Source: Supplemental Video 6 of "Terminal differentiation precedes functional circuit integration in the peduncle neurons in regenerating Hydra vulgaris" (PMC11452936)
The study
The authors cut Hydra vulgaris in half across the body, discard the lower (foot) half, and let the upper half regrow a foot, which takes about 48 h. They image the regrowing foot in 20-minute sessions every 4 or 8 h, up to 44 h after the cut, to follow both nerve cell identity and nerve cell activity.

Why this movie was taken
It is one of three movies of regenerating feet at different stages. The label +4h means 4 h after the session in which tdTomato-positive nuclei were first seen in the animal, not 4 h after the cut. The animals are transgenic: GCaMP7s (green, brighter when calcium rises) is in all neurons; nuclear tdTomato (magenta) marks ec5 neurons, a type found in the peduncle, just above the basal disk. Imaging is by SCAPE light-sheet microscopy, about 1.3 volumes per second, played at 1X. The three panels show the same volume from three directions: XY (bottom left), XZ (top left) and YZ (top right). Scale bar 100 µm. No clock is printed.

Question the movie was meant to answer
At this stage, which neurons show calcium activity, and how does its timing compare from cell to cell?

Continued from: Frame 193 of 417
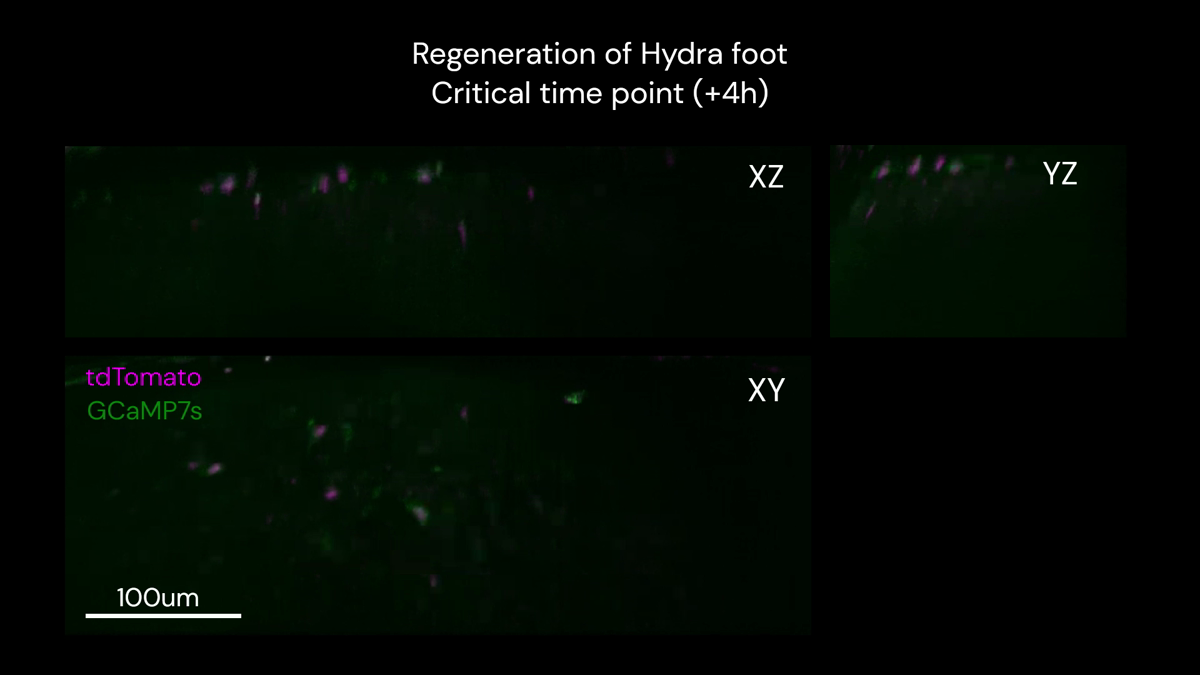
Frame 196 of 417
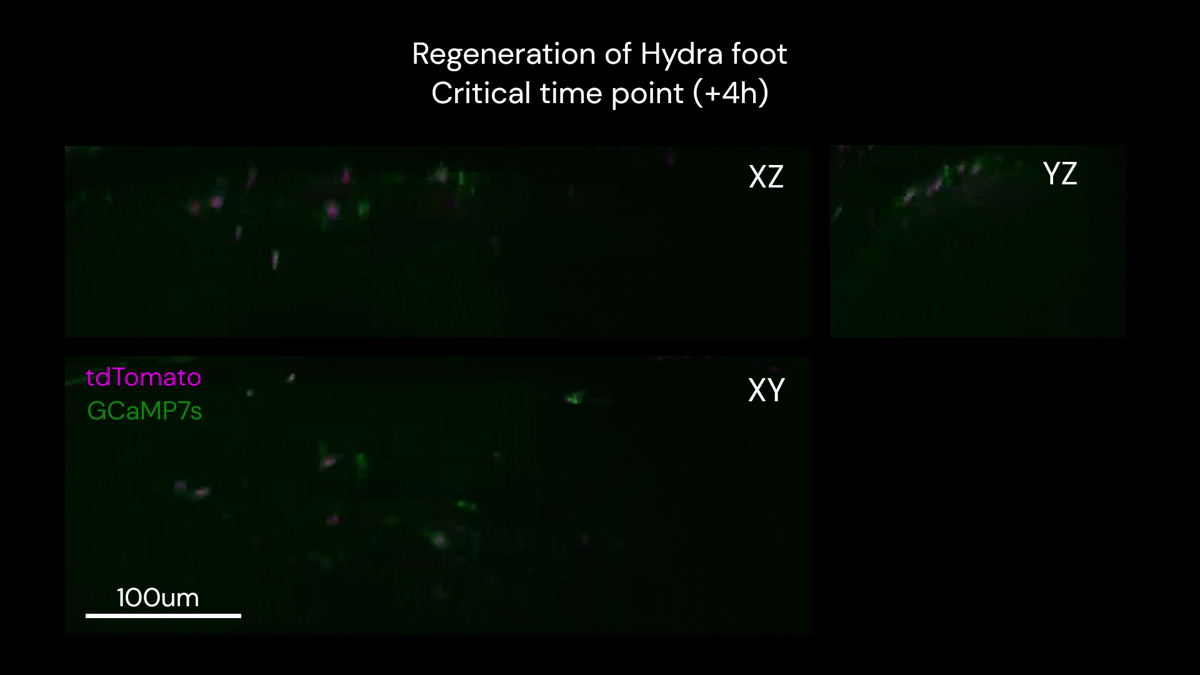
The active group fires again, confirming that the paling at the end of the last interval was the start of another cycle. In the next volume GCaMP7s strengthens in the curved process and around the upper ec5 nucleus, while the shallower ec5 cell, which had already brightened, stays pale and the spots beside it stand out. The paired nuclei stay pale. The shallower cell may therefore lead by up to one volume, though tissue motion makes this tentative. Two flank ec5 nuclei also look paler, one despite sinking about 36 µm. Depth should weaken GCaMP7s more than tdTomato, so this supports a real calcium rise and wider ec5 participation, although fast motion may blur the colour separation. The lower ec5 nucleus still shows no clear rise.

The foot now jumps, after hardly moving while the shallower cell brightened, so calcium again starts before the fast movement. Nuclei shift about 15–35 µm, and the lower and shallower ones end about 17% farther apart. Flank cells sink while shallow ones hold their depth, so the tissue is probably rolling as well; this firing coincides with widening along one axis, not with shortening along it.

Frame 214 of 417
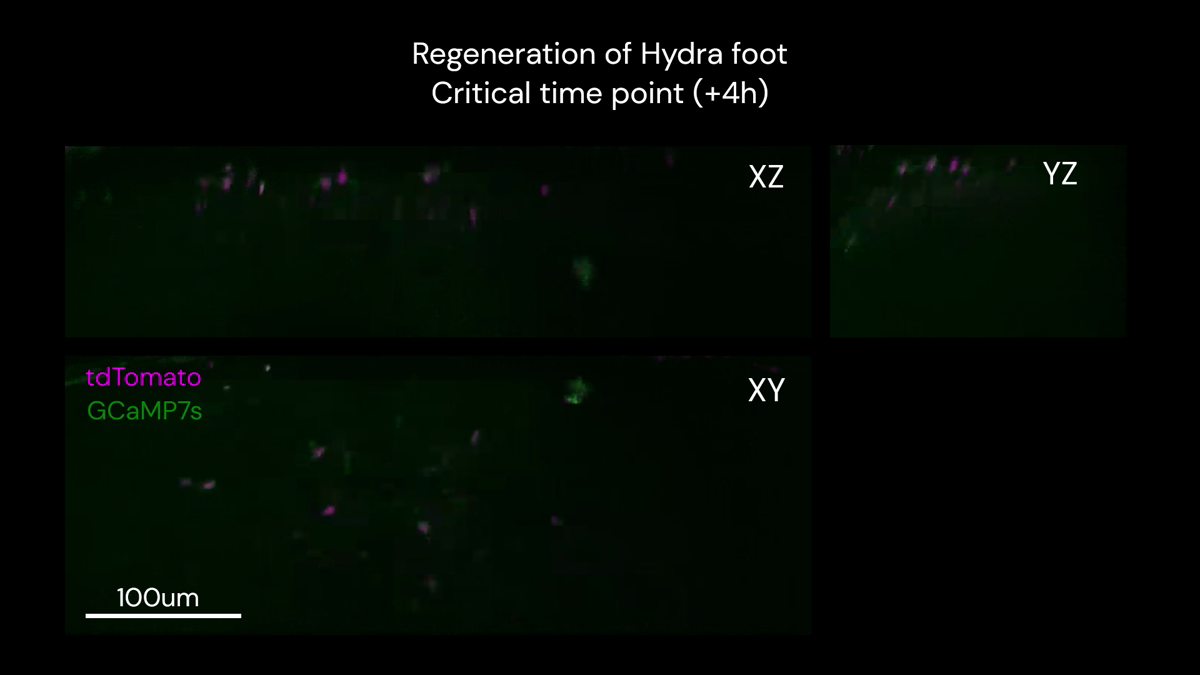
The active group ends this calcium event and falls quiet. GCaMP7s fades progressively in the curved process, in the spots beside the shallower ec5 cell and around the upper ec5 nucleus, leaving mostly tdTomato. The upper nucleus rises about 15 µm, which should favour GCaMP7s, so its calcium probably really fell. A deeper ec5 cell likewise rises nearly 20 µm yet goes from pale to clearly tdTomato, supporting ec5 participation outside the cluster. The lower ec5 nucleus again shows no clear response.

The flank rises by up to about 45 µm, quickly at first and then more slowly, while shallow cells move much less, so the foot is probably rolling back. The lower and shallower nuclei end about 11% closer as calcium falls, slowly undoing the separation that came with the firing. This fits tissue relaxing after a brief pull.

A diffuse, GCaMP7s-rich body about 20 µm across appears deep beside the fixed patch. It brightens while rising and shifting, so it was probably carried into view; its late brightening does not establish a second, out-of-phase group.

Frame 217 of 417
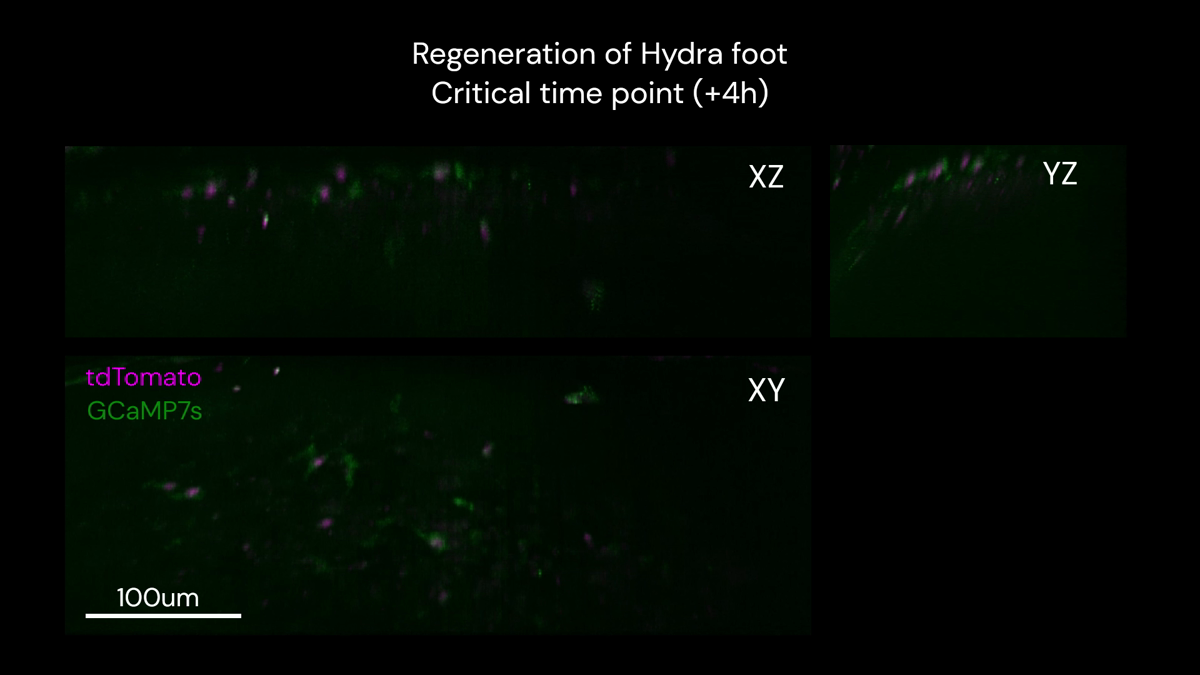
The active group fires again, and GCaMP7s now outlines more of each cell. Between two consecutive volumes it wraps the upper ec5 nucleus and extends from it in short branches, and it forms a halo with a tapering process around the shallower ec5 nucleus. This volume is also rendered more sharply than those before it, so the finer outline is partly image detail, but the signal itself rises by about half in both cells. Cytoplasm and neurites continuous with tdTomato nuclei would look like this, so these ec5 cells are probably active themselves rather than overlapped by neighbours. The curved process and the spots near the shallower cell brighten too, with no clear leader. A flank ec5 nucleus turns paler despite sinking about 10 µm, supporting a real calcium rise there. The lower ec5 nucleus, amid these responders, still shows none.

The tissue moves in the same volume: nuclei jump about 8 µm and the lower and shallower ones end about 17% farther apart. Firing again goes with abrupt widening along one axis, with rolling possibly adding to it. The deep GCaMP7s-rich body sinks about 15 µm and dims, so its fading does not show opposite-phase activity.

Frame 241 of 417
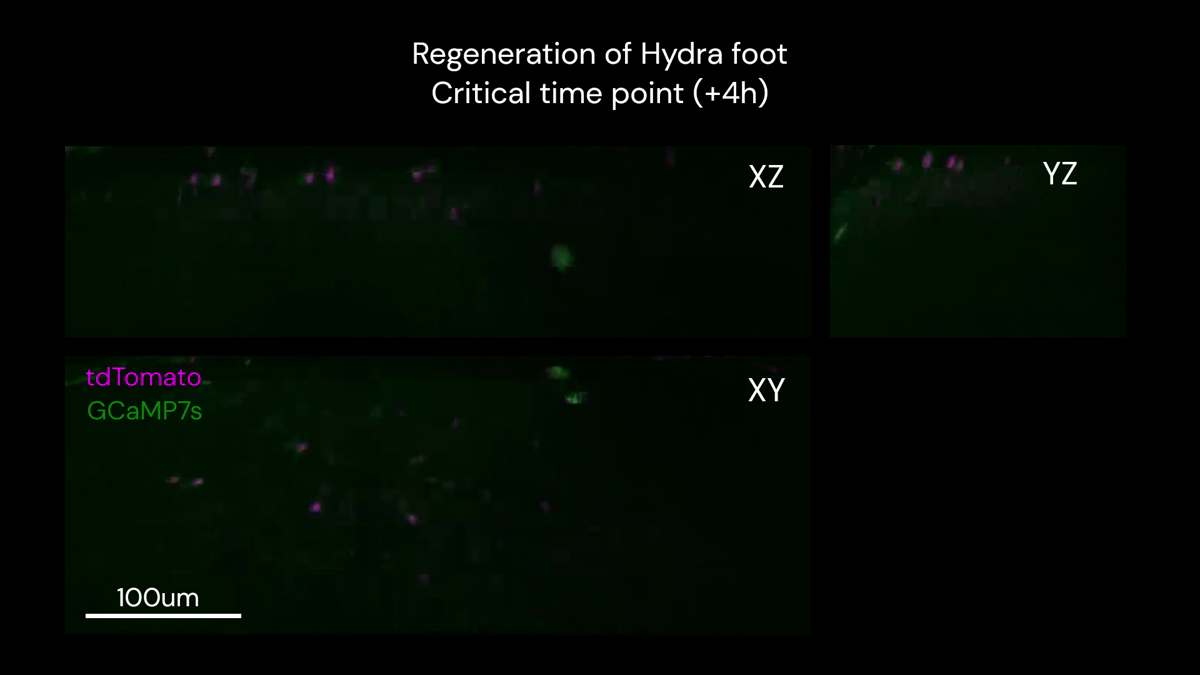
The active group winds down, its calcium falling far more slowly than it rose. GCaMP7s stays strong briefly, then drains from the branches of the upper ec5 nucleus and from the curved process. The shallower ec5 cell stays pale longer, then becomes mostly tdTomato. A fast rise and slow fall fit a burst of spikes followed by calcium clearance, though slow GCaMP7s unbinding probably stretches the fall, and coarser detail at the end may hide faint processes. A deeper ec5 cell rises about 11 µm yet loses its pallor, supporting real participation there. The lower ec5 nucleus again shows none.

The tissue moves gradually as calcium falls: the paired nuclei and those farther along end about 12% closer. Approach as calcium falls, after separation with firing, now recurs, but rolling could still explain it.

The deep GCaMP7s-rich body rises about 24 µm, travels with nearby ec5 nuclei and separates from the fixed patch. It is therefore probably part of the animal, and its brightening is probably optical.

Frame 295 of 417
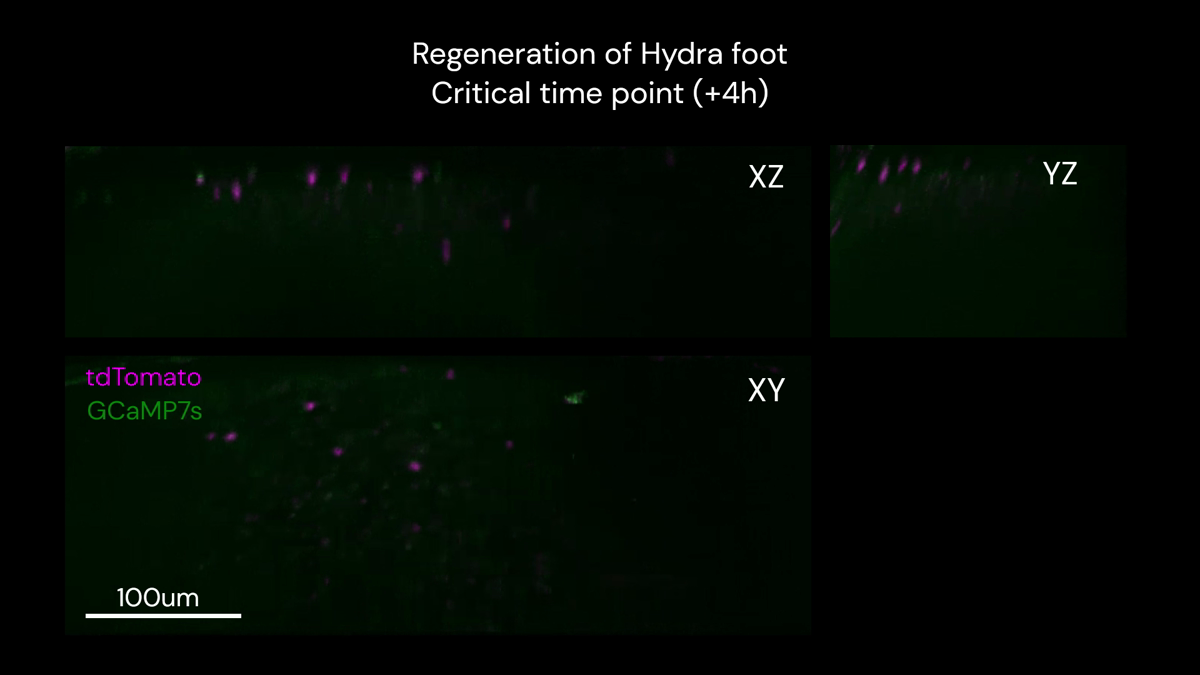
The active group completes another calcium cycle and then falls quiet. GCaMP7s surges early, within one or two volumes, in the branches around the upper ec5 nucleus, at the shallower ec5 cell and in the process beside the upper nucleus, while the paired nuclei pale. It holds, then drains gradually, with the shallower cell among the last to lose its pallor. By the end both main ec5 responders are mostly tdTomato at almost unchanged depth, so their calcium probably really fell. The lower ec5 nucleus again stays unresponsive while its neighbours fire, so it may have ec5 identity without yet being functionally coupled.

Most nuclei shift about 25–35 µm toward the flank, in the quiet before firing and again as calcium drains. Firing interrupts this drift: the lower and shallower nuclei draw closer beforehand, separate by about 9% as calcium rises, hold, and then resume their approach, ending about 20% closer than at the start. Separation with firing and approach in quiet therefore recur. A deep ec5 cell sinks about 24 µm as shallow cells hold their depth, so rolling again contributes. The deep GCaMP7s-rich body disappears, probably carried out of view.

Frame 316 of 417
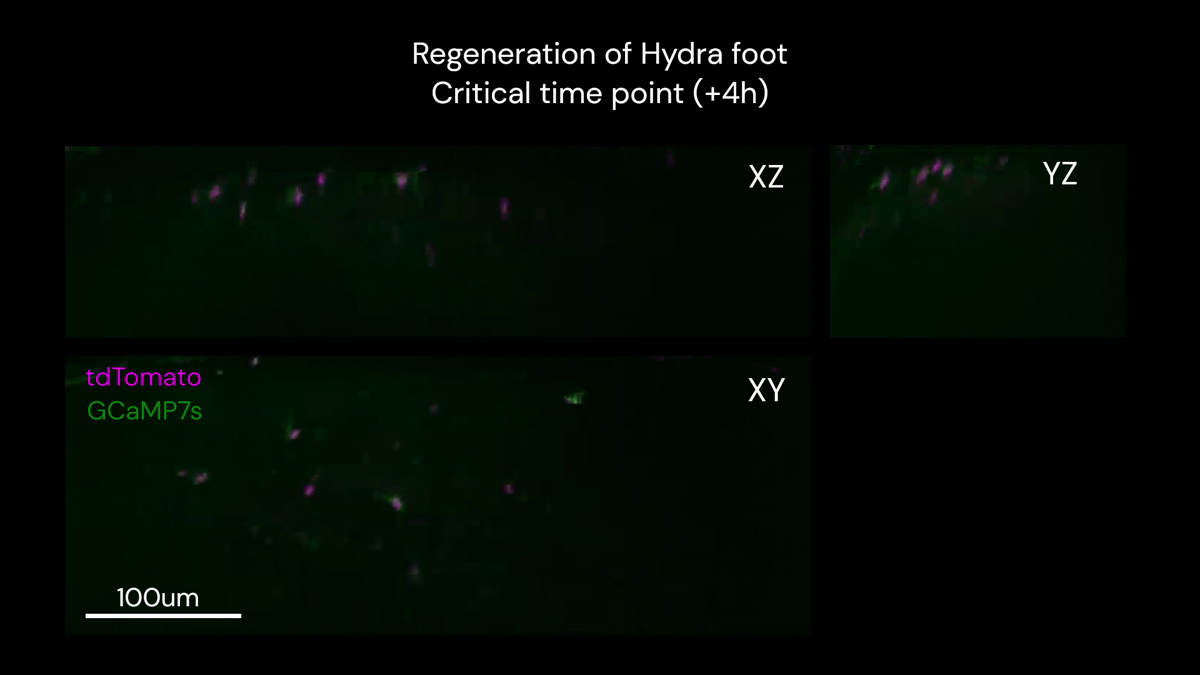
The active group fires again after its quiet spell, and ec5 and non-ec5 neurons take part together. In a single volume GCaMP7s rises around the upper ec5 nucleus, in the process beside it and in the shallower ec5 cell, while the paired nuclei turn pale, with no clear leader. The upper nucleus then sinks about 13 µm yet keeps its GCaMP7s, so the rise is probably real calcium. A GCaMP7s-only spot beyond the shallower cell brightens and fades with them, probably a non-ec5 neuron in the same group. The lower ec5 nucleus again shows no clear response of its own. GCaMP7s then drains from the process first, leaving the shallower cell still pale.

Nuclei shift about 20–33 µm, with an abrupt 12 µm step over the first two volumes that reverses the drift of the quiet spell. The lower and shallower ones separate by about 13% in that step, then hold that spacing as calcium falls. Separation again comes with the onset of firing; the slower approach has not yet begun, and unequal sinking means rolling still contributes.

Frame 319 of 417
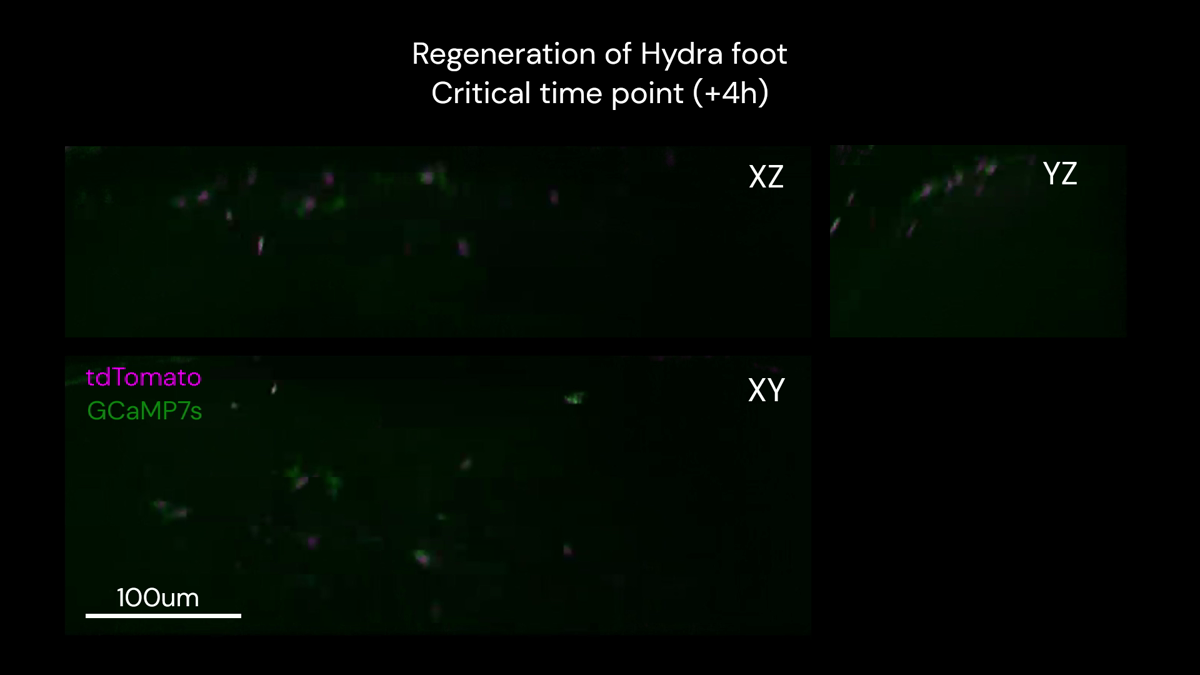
The active group fires again before its previous calcium event has fully cleared, so its cells can restart together without a long quiet spell. Between two consecutive volumes GCaMP7s refills the short branches around the upper ec5 nucleus and the curved process beside it, returns next to the paired nuclei, and stays strong at the shallower ec5 cell. No cell clearly leads. A flank ec5 cell sinks about 20 µm yet looks paler, supporting a real calcium rise there. The lower ec5 nucleus, amid the responders, still shows none.

The tissue jumps about 20–55 µm in the same volume step, the largest such jump so far. The lower and shallower nuclei separate by roughly 26% at almost constant depth, while the upper and lower nuclei, spaced across that direction, barely separate. This favours real stretching along one axis, with rolling adding to it, and strengthens the link between firing and separation. Contraction elsewhere might be pulling this region. Calcium and movement change in the same step, so this event cannot order them.

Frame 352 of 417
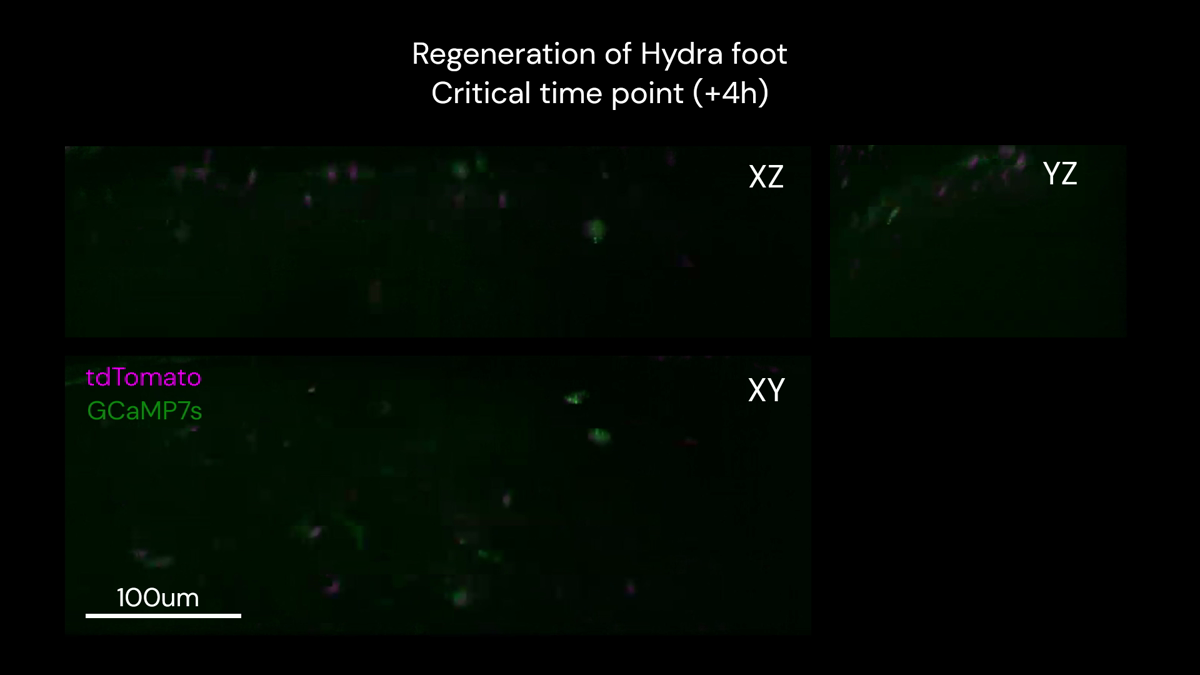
The active group lets this calcium event begin to drain, then fires again about midway and once more in the last volume. GCaMP7s lingers in the branches of the upper ec5 nucleus and in the curved process while falling at the shallower ec5 cell. The midway event is strongest in the shallower cell and the GCaMP7s-only spots beyond it, and a flank ec5 nucleus pales with them; the upper nucleus and process gain little. Signal then declines, until the shallower cell, the process and the upper nucleus all brighten together at the end. The upper nucleus rises about 20 µm overall, which should favour GCaMP7s, so its decline between events is probably real. The lower ec5 nucleus stays unresponsive.

Nuclei shift about 35 µm in all, mostly in two quick steps that accompany these two events. The lower and shallower ones hold their spacing in between or draw slightly closer, and they end about 14% farther apart at nearly constant depth. Stretching therefore again comes with firing rather than with the calcium fall, which keeps the link I drew last time. The rising flank shows that rolling continues.

The deep GCaMP7s-rich body returns and brightens while rising about 45 µm, so again this is probably optical.

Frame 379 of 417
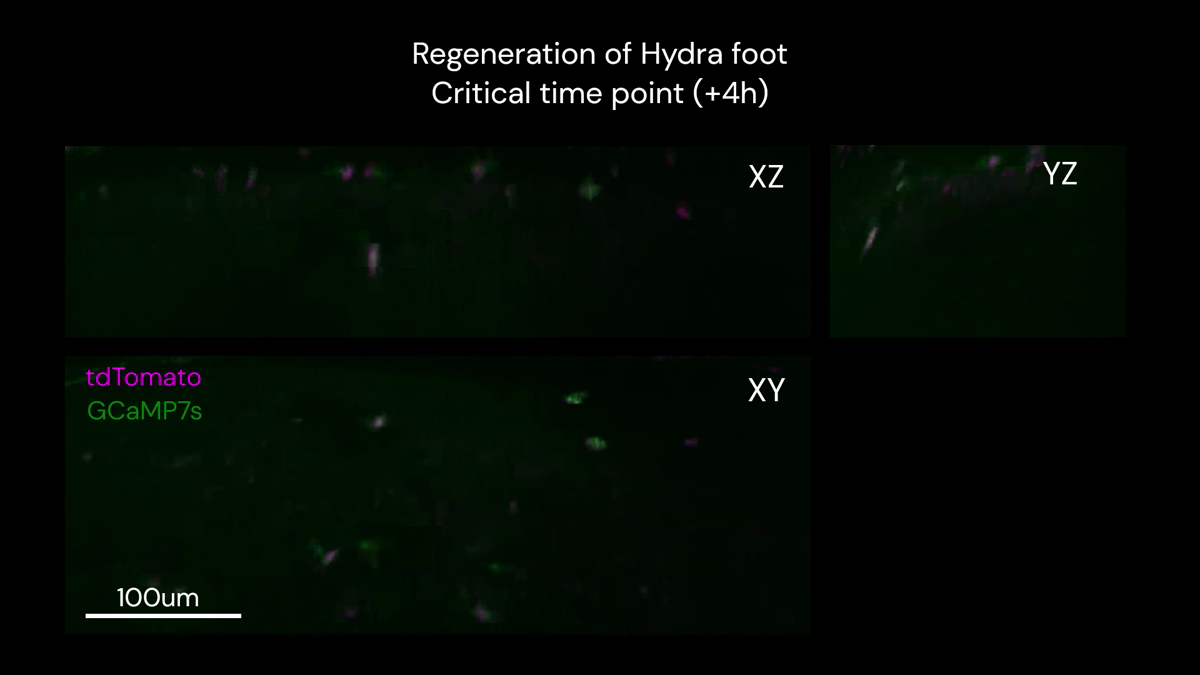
The active group lets the calcium event that had just begun clear, stays quiet briefly, then fires again. GCaMP7s drains from the upper ec5 nucleus's surroundings and the shallower ec5 cell within a few volumes and weakens in the curved process. It then returns around the upper nucleus and at the shallower cell, more weakly in the process, with no clear leader. The lower nucleus is dim and shows no rise.

A deep ec5 cell on the flank rises about 20 µm, mostly before this firing, which explains its early brightening. Its late paling is different: it turns from mostly tdTomato to nearly balanced signals while rising only a few micrometres, during the group's firing. Its calcium has probably risen too, widening ec5 participation.

Shallow nuclei move about 15–20 µm in all, with a quick step of about 5 µm as the group fires, in the same direction as at earlier firings. The lower and shallower ones separate by only about 3%, perhaps because they had not drawn back together since the last event. The deep GCaMP7s-rich body ends dimmer despite rising about 25 µm, so depth alone no longer explains its brightness; its calcium may have fallen, or the plane sampled may have changed.

